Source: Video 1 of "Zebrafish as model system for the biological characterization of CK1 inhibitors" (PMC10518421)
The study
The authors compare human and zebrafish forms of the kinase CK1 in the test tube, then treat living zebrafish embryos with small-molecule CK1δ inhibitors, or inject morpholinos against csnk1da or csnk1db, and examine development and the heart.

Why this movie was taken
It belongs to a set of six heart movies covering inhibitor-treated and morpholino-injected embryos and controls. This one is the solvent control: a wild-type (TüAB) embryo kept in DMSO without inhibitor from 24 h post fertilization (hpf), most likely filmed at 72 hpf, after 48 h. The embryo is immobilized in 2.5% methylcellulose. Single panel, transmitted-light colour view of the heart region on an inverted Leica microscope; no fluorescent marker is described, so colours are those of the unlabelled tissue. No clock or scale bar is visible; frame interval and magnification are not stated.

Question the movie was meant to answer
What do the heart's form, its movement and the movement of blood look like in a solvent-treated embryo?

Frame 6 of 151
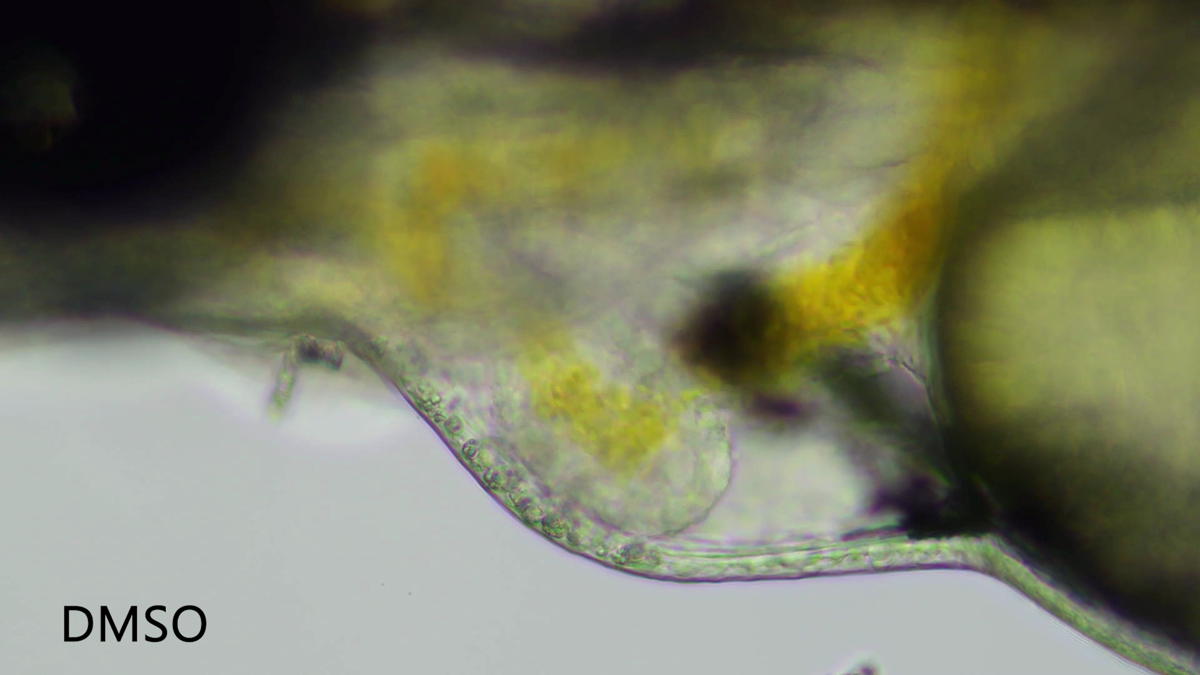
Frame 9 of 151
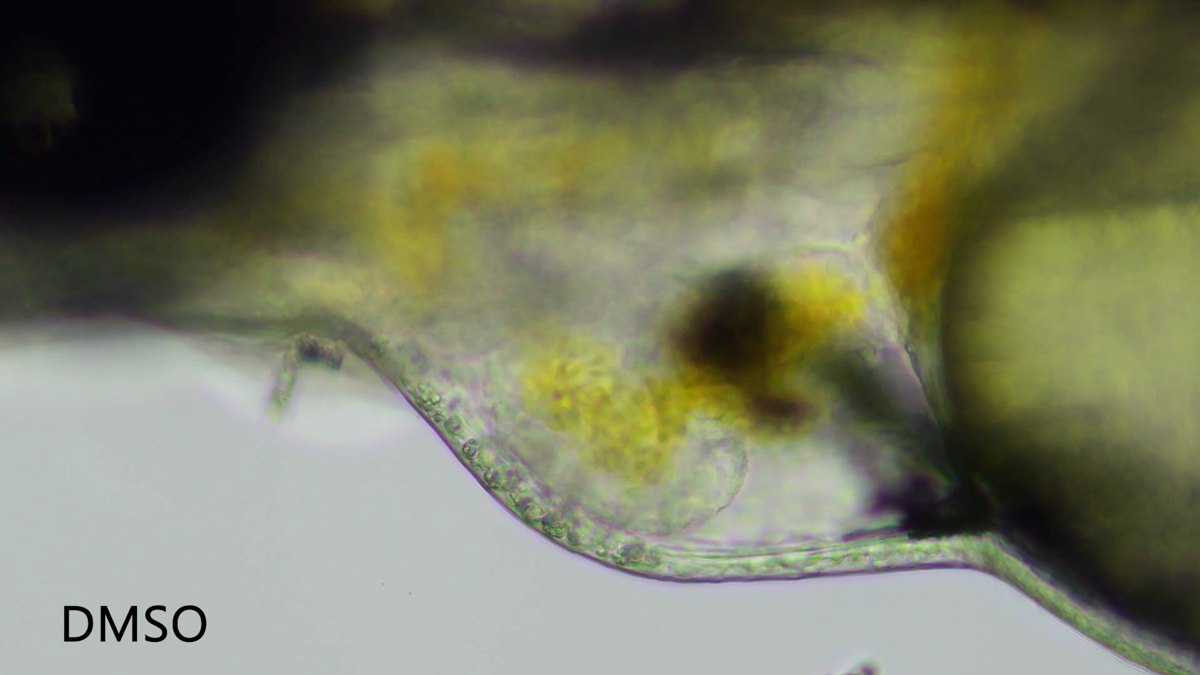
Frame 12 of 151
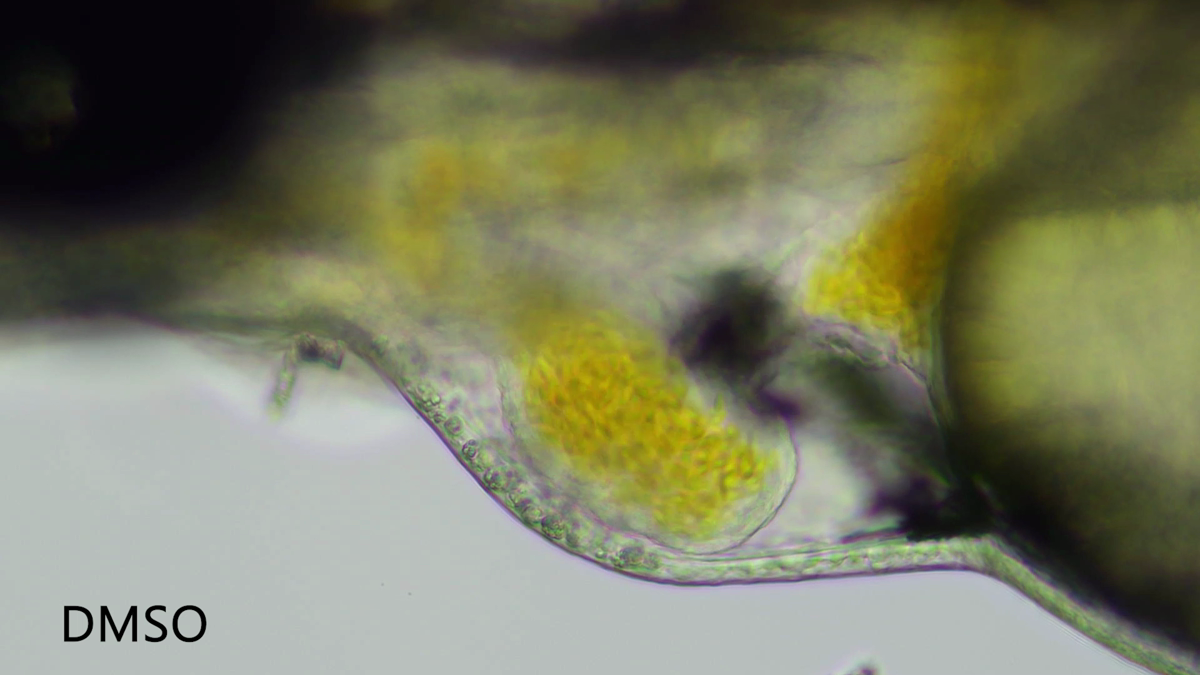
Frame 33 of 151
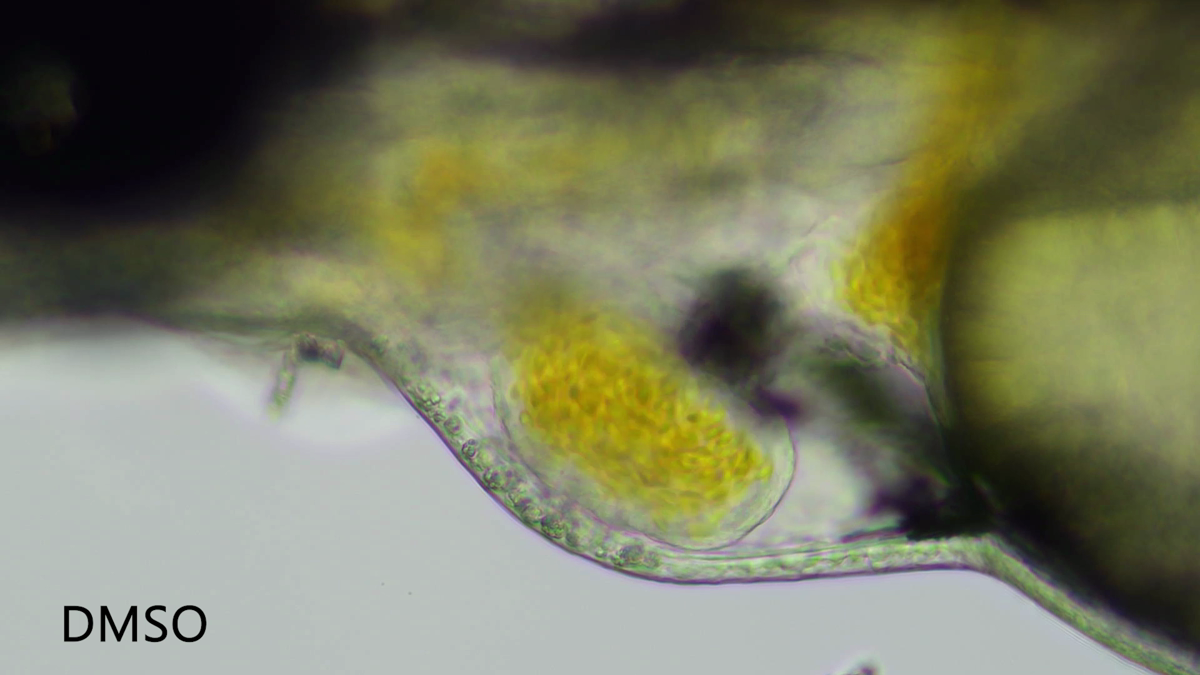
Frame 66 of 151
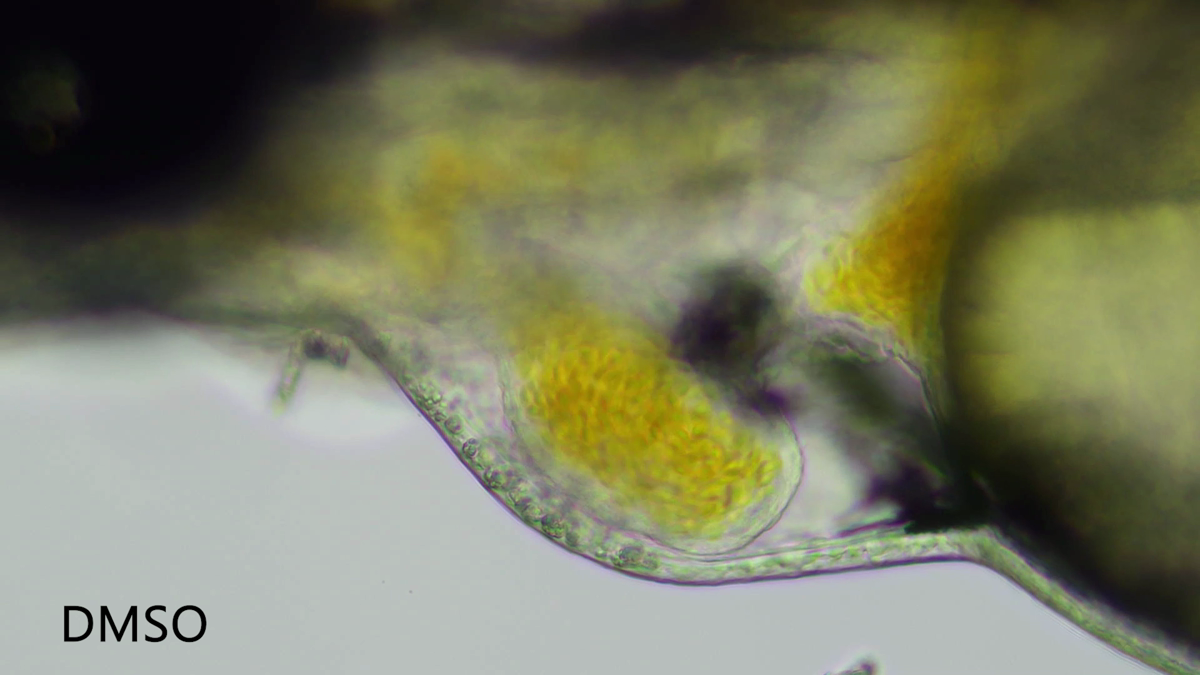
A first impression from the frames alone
Blood enters or lingers in the canal at minimum ventricular size, before the main atrial delivery. A thin strand or faint band of erythrocytes appears in the gap as the ventricle becomes smallest (frames 6, 39, 52, 95, 116 and 138). The broad bridge forms only later (frames 9, 31 and 129). In frame 52 a few erythrocytes lie at the canal edge of the ventricle while the atrium is still full and already separating from the vein. A two-step inflow would imply that the relaxing ventricle draws in blood before the atrial push, possibly by suction. The opposite reading is a small late-systolic leak through immature valve tissue. Trapped or out-of-focus atrial blood is also possible. Direction is unresolved, and the two readings have opposite meanings for valve health, which is what an inhibitor study would want to compare.

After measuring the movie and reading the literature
Thin blood thread bridges heart chambers before filling
In one normal-looking zebrafish embryo, in all 14 heartbeats filmed, a thin thread of blood joins the two heart chambers at the end of the ventricle's squeeze, two to four frames before the main load arrives, and which way its cells move could not be determined.

Two things could not be settled: which way the cells in the thread move, and whether the thread lies inside the canal. Neither direction, focal plane nor pressure can be read from this file with the tests run, and no calls remain.

What is seen is simple. In this one solvent-control embryo the ventricle empties to a small yellow core, and as it finishes, a strand of red cells joins that core to the blood waiting in the atrium. The thread precedes the broad bridge in 14 of 14 beats, by two to four frames. It starts within one frame of minimum ventricular blood in 14 of 14 beats and before the atrial blood peak in 13 of 14. Skin points are static.

The timing narrows the causes but does not choose one. The thread starts one frame before the smallest position of the basal wall in 8 of 14 beats, in the same frame in 6 and later in none; three of the 8 differ by only 1-2 px. The pooled estimate, 0.10 cycle before the wall minimum, is about one frame and rests on a threshold. Suction after visible widening is therefore an unlikely start, but relaxation before visible widening is not excluded. Ventricular blood rises slightly in 12 of 14 beats while only the thread is there, under 2% of the stroke, so nearly all filling comes later.

Some measurements pull the other way. The ventricular core's texture moved atrium-ward just before the thread, on weak matches, and a tongue tapers from the ventricular side; both suit a leak. The gap thins again midway on a fixed path, against a steady column. The start of atrial contraction is not sharply defined, and frame 52, the first reader's main example, is already past the atrial peak.

I favour incomplete closure with little net flow (50%), then a small leak (20%), early inflow (20%) and projection (10%). No other movie gave a clean test.

In the passages and figures viewed the source paper does not describe this; Image1, Image2 and Tables 1-7 stayed unopened. The nearest paper, PMC2773122, already shows forward, backward and no-flow phases in this canal with direction resolved. What remains is a small timing detail in a single fish. Fast filming with labelled cells would settle it.

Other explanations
(1) Small end-systolic backflow through an immature valve (about 20%). For: onset at the end of emptying in 14 of 14 beats; a tongue tapering from the ventricular core in frames 104, 105 and 137; ventricular-core texture shift of -4.4 px/frame, atrium-ward, just before phase 0, though only 17 of 33 matches were usable and the range (-8.6 to +3.5) spans zero. Against: no cell followed into the atrium; ventricular blood rises in 12 of 14 beats after onset.
(2) Early inflow by ventricular relaxation or suction (about 20%). For: the same rise in 12 of 14; in 6 of 14 beats onset is in the very frame of the wall minimum, and relaxation may begin before the wall visibly moves. Against: in 8 of 14 onset is one frame before the minimum; the gain is tiny and could be cells rotating or changing focus. Suction is not excluded, as one basal wall edge is neither chamber volume nor pressure.
(3) Out-of-focus atrial blood projected over the gap (about 10%). For: single focal plane, dark pigment cell beside the gap; no focal test possible. Against: elongated cells resolved in the strand in frames 6, 29, 40 and 104.
(4) Drift or repeated frames: rejected; recurs in 14 of 14 beats, no consecutive frames repeat, skin points static.
Atrial contraction as trigger is poorly tested: the venous-end index drops from 0.87 to 0.61 between phase 0.04 and 0.08, but had drifted down from 1.23 since -0.28, and was only pooled, not counted per beat.

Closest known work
Nearest: PMC2773122 (opened). Forward, backward and no-flow parts of each beat in the zebrafish atrioventricular canal at 36-58 hpf; retrograde fraction 35 +/- 7% in 48 hpf controls; names an E wave (ventricular suction) and A wave (atrial contraction). Same: canal phases around the ventricular cycle before valves mature. Different: direction was resolved there. What is left as new is only the timing of a thin erythrocyte thread, in one embryo (most likely 72 hpf), with direction unresolved.
PMC3751826 (opened in passages): ventricular contraction drives backflow, reduced by 110-120 hpf; minimal canal velocity during diastasis in the 20-30 hpf tube.
PMC6831700 (opened in passages): describes 72 hpf valves as not fully preventing retrograde flow; supports incomplete closure.
PMC8284633 (search excerpt only, not opened): blood cells crossing valves at 200 volumes per second.

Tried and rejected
Template tracking: displacement not separable from wall motion; not used for direction. Path kymograph: no sloped streak giving direction. Frame rate not recoverable, so no times in ms. Basal-region curve in Std Ctrl MO: chambers overlap. Wall edge detection fails when the ventricle is large and in some single frames before onset. My earlier statement that suction cannot start the thread is withdrawn: 6 of 14 beats do not separate onset from the wall minimum, and pressure was not measured.

